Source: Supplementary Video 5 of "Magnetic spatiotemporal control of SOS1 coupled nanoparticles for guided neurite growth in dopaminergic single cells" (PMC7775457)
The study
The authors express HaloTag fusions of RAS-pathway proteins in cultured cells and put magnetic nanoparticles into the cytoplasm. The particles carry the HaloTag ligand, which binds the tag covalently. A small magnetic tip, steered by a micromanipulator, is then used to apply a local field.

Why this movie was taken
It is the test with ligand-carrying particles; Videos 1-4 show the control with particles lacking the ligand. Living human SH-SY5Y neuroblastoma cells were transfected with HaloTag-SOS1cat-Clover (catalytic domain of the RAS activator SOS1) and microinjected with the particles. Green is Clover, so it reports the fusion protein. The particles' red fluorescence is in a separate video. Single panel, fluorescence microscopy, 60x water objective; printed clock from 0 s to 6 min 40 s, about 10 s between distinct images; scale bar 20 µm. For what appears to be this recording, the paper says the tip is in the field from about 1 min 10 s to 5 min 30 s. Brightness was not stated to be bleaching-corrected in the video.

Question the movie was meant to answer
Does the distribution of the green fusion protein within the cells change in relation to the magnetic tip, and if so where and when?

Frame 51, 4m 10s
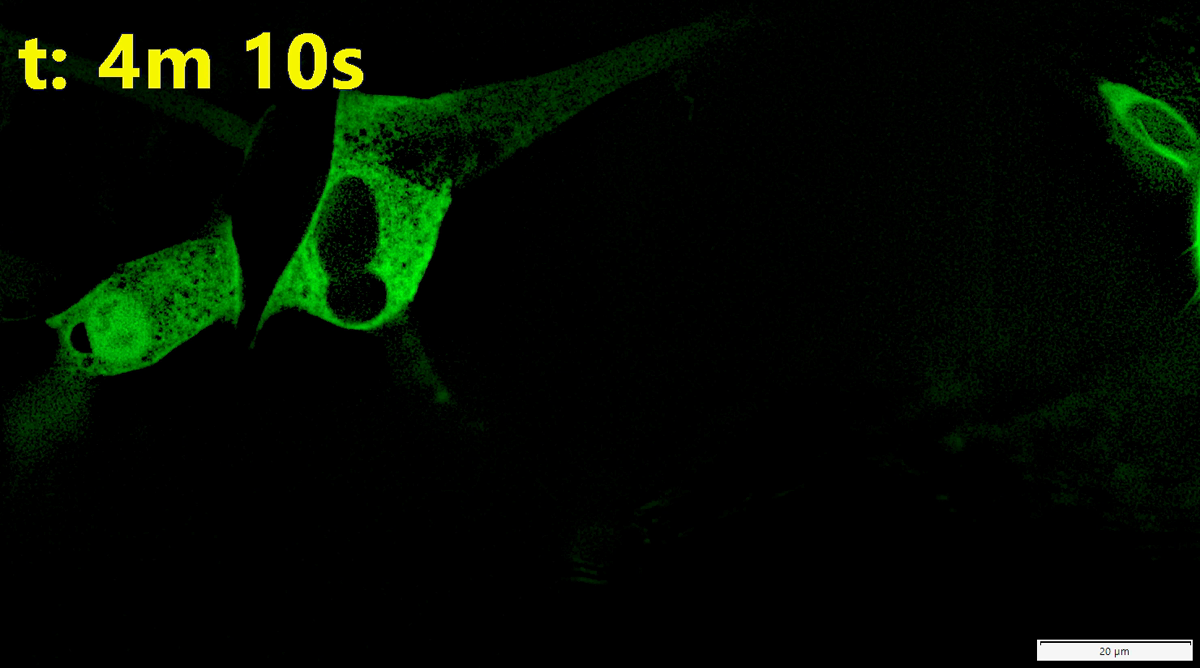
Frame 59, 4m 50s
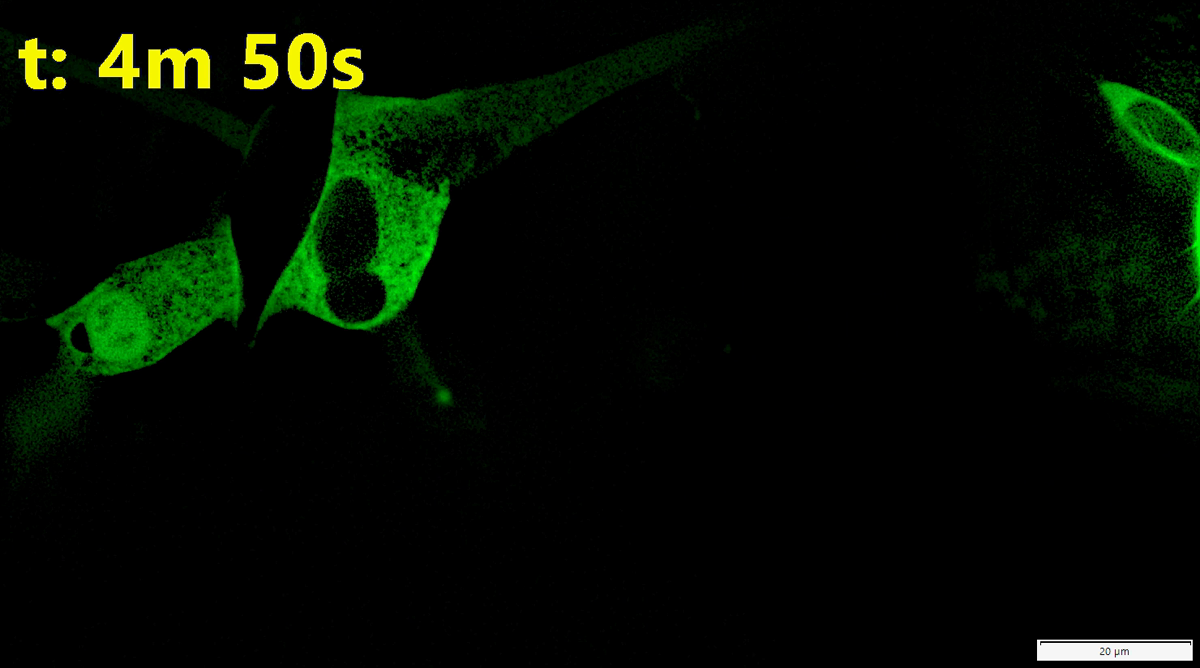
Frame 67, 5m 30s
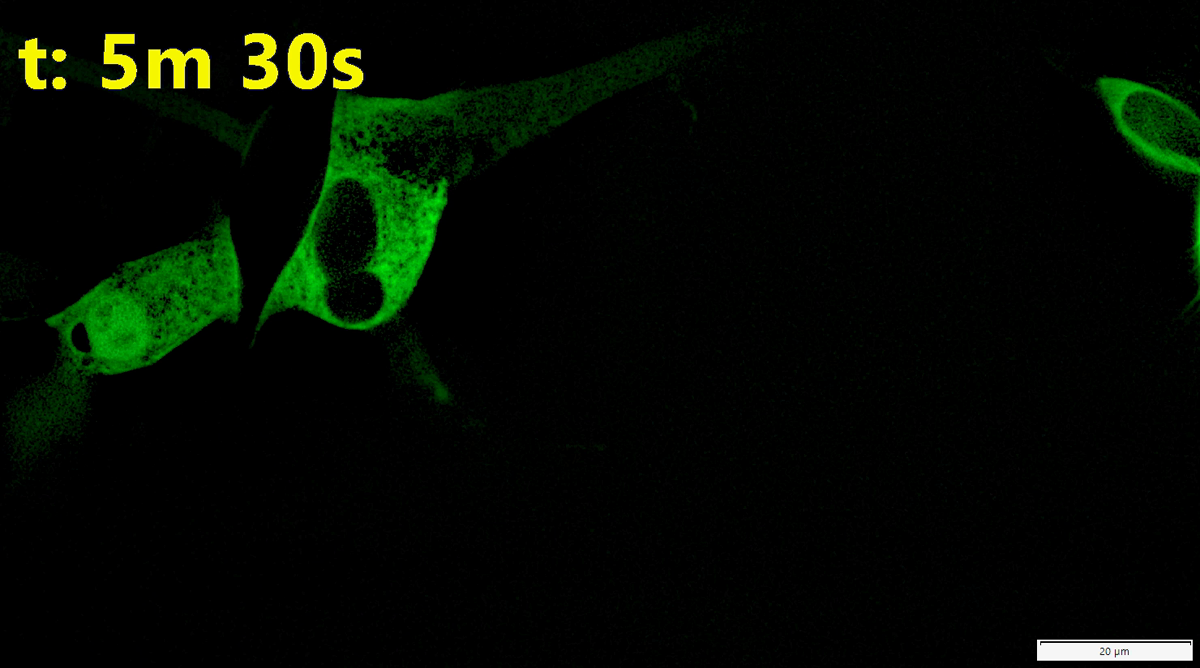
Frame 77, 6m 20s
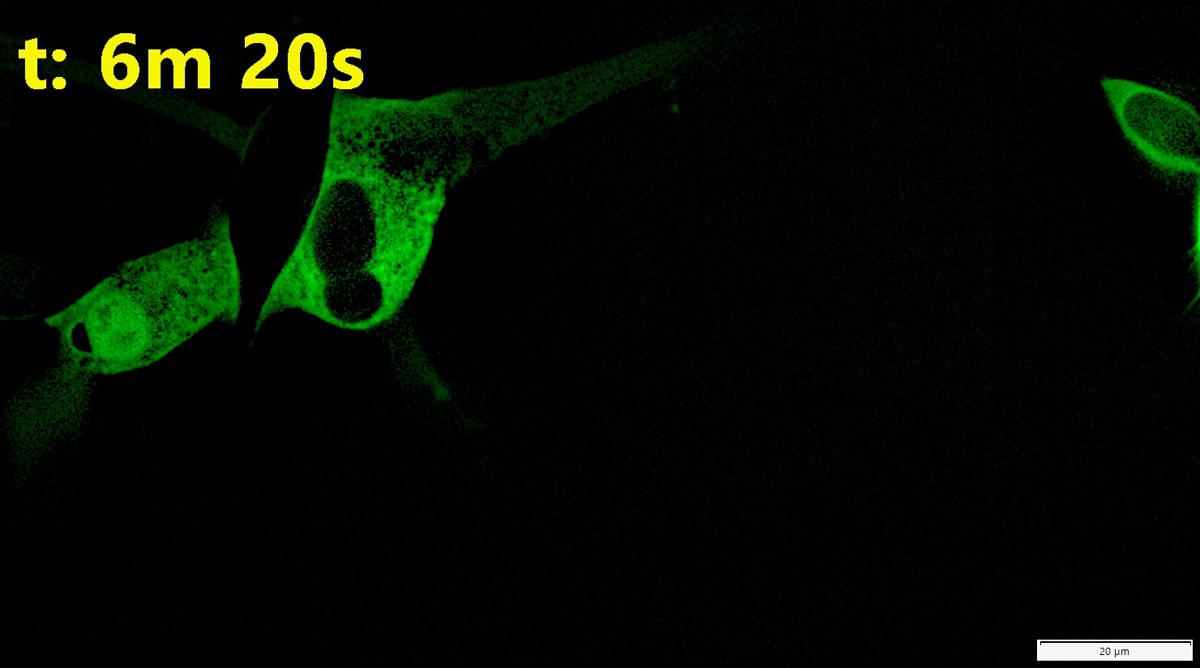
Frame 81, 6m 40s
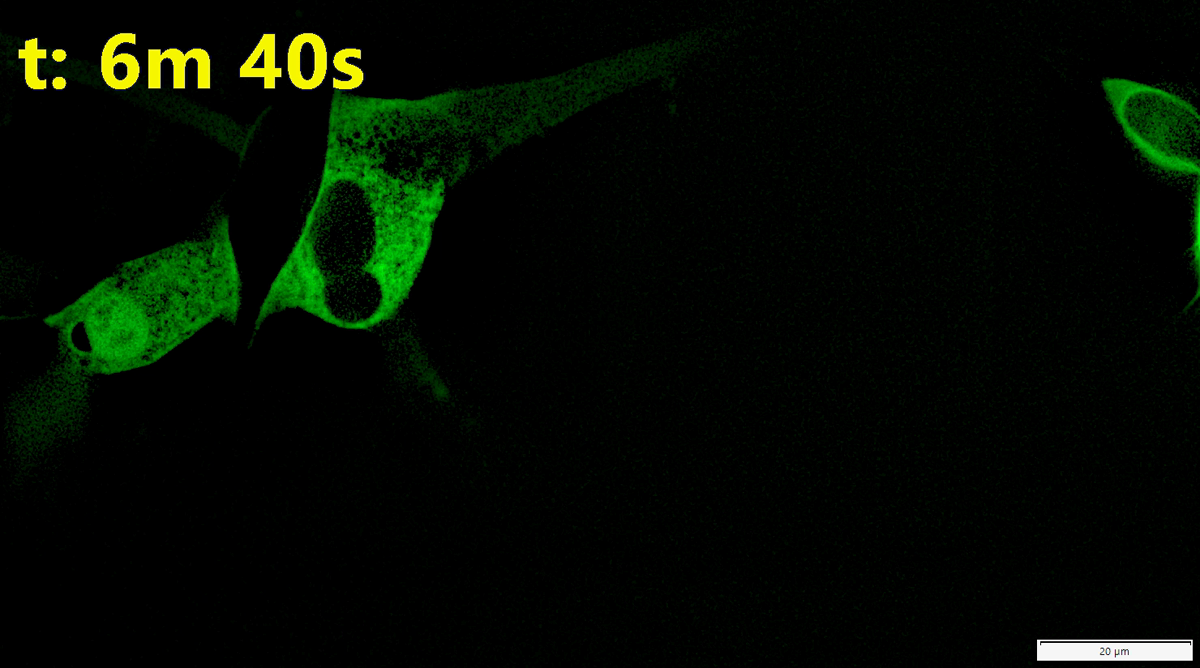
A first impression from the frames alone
A compact SOS1cat spot forms late and keeps growing after the tip's closest approach. Seen: the spot appears near 3 min 50 s, grows to a peak at 4 min 40 s to 4 min 50 s after the flank has peaked, then smears back along the process and persists dimly. From the notes: the tip was closest at 3 min 50 s to 4 min and had already retreated to about 24-29 µm while the spot grew. Inference: particles already in the process may continue to arrive and pile up at a dead end, so the lag would reflect transport through a narrow channel. A thin process also holds little unbound fusion, so the carried fraction stands out better than in the cell body.

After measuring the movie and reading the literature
Magnet-pulled protein piles up at process tip
In one thin process of one cell, a bright dot of particle-bound protein built up while a magnet was held roughly in line with it and spread back as the magnet moved away, which the paper already shows and plots.

What could not be tested comes first: there is no bleaching test, volume marker, z-stack or repeat, and the tip's angle and distance changed together. Everything about cause below rests on one spot in one process of one cell.

The spot is real. Green near the end of the lower process is barely above background until about 3:20, rises from 3:30, is 26-30 units at the tip's closest approach (3:50-4:00) and reaches 93 at 4:50. It is unsaturated, and the cell's sharpness is steady while it grows. The first reader's description holds, with a slightly earlier onset.

Particles rise in the same place at the same time (r = 0.975, zero lag). The whole process gained about 20-fold in red, so the reader's idea that the particles were already there does not fit; supply from the cell body is the likely source. G/R is about 0.47 at the spot, against 1.1 in the mid cell body at the time, but the process root also reads 0.47. So the process as a whole is particle-rich, and some local swelling remains possible. In the no-ligand control, 2 of 2 processes examined collected red without matching green, which argues against bleed-through.

Why so late? The tip backed off after closest approach, but to about 27-32 µm and still within 21-34° of the process axis until 4:40, so the pull continued while the spot grew. By 5:00 the tip was at 94°, and the spot had lost 27% of its green while the process total had not fallen: particles spread back along it. Accumulation under continued pull is the simplest reading. It is not perfect. The spot dipped at 4:00 with the tip close; it had not fallen at 4:50, when the tip was already at 69°; and it began about 20 s after alignment. A short transport delay, as the reader proposed, is therefore possible.

A second, hair-like process of the same cell goes partly against a general rule. It collected up to 202 units of red, mostly after 5:00, kept it when the tip had gone, and showed only about a tenth as much green. The strong green spot is thus 1 of 2 processes examined, and I claim nothing wider.

The paper reports the finding. Figure 4 shows the spot, Figure 5A outlines it, Figure 5C plots its growth at 4:10, 4:30 and 4:50, and the text says accumulation was enhanced later and did not fully reverse. An earlier paper from the group, PMC6787644, showed particles reaching a neurite tip within 50 s. Only the tip geometry and channel ratio are added. Interest is low.

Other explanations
Transport delay through the narrow process as the main reason for late growth (the first reader's idea), about 25%, as a modifier of the best explanation. For: onset follows alignment by about 20 s and the peak outlasts it by up to 10 s. Against: the pull was still on and roughly along the process until 4:40. 'Already in the process' as the source is contradicted by the 20-fold rise in process red; supply from the cell body is inferred.
Swelling filled with free fusion, about 4%. Against: G/R of 0.47 against 1.1 in the mid cell body. But the process root at 4:50 is also 0.47, so the ratio shows particle-rich cytoplasm in the whole process and does not by itself rule out a local swelling filled with it; this version, part swelling and part accumulation, is untested, about 12%.
Bleed-through of red into green, about 3%. Against: control spot G/R about 0.03 and hair-like process about 0.1, both far below 0.47. The control spot's red is saturated, and exposures may differ between recordings.
Focus or process movement, about 4%. Against: stable sharpness, stable spot position. A local tilt of the process alone is untested.

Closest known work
PMC7775457 (source, opened): same spot, timing and explanation. PMC6787644 (opened by passages): same group, 2019; microinjected particles move down to a neurite tip in induced human neurons within 50 s of magnet application; same transport, but no cell-expressed fusion captured. Left as new: only the tip angle and distance trace and the two-channel ratio for one event. PMC8471295, PMC9653228, PMC8830762: seen in searches, not opened.

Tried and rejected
First flank box lay partly off the cell and was replaced by a strip along the cell edge. Automatic tip positions at frames 11, 13, 37 and 67 were uncertain and not used. Late decay rates (green -0.0085/s, red -0.0052/s) and the fall of spot G/R from 0.48 to 0.32 were not read as unloading, because Clover bleaches. Control spot green up to 18.6 units: slight bleed-through or free fusion, undecided. My earlier statements that the spot fell within 10 s of the tip swinging sideways, and that no transport delay is needed, were too strong: the 4:50 image and the onset go against them. Measurement of the hair-like process is noisy, since it moves and its early box maxima sit on the box edge.

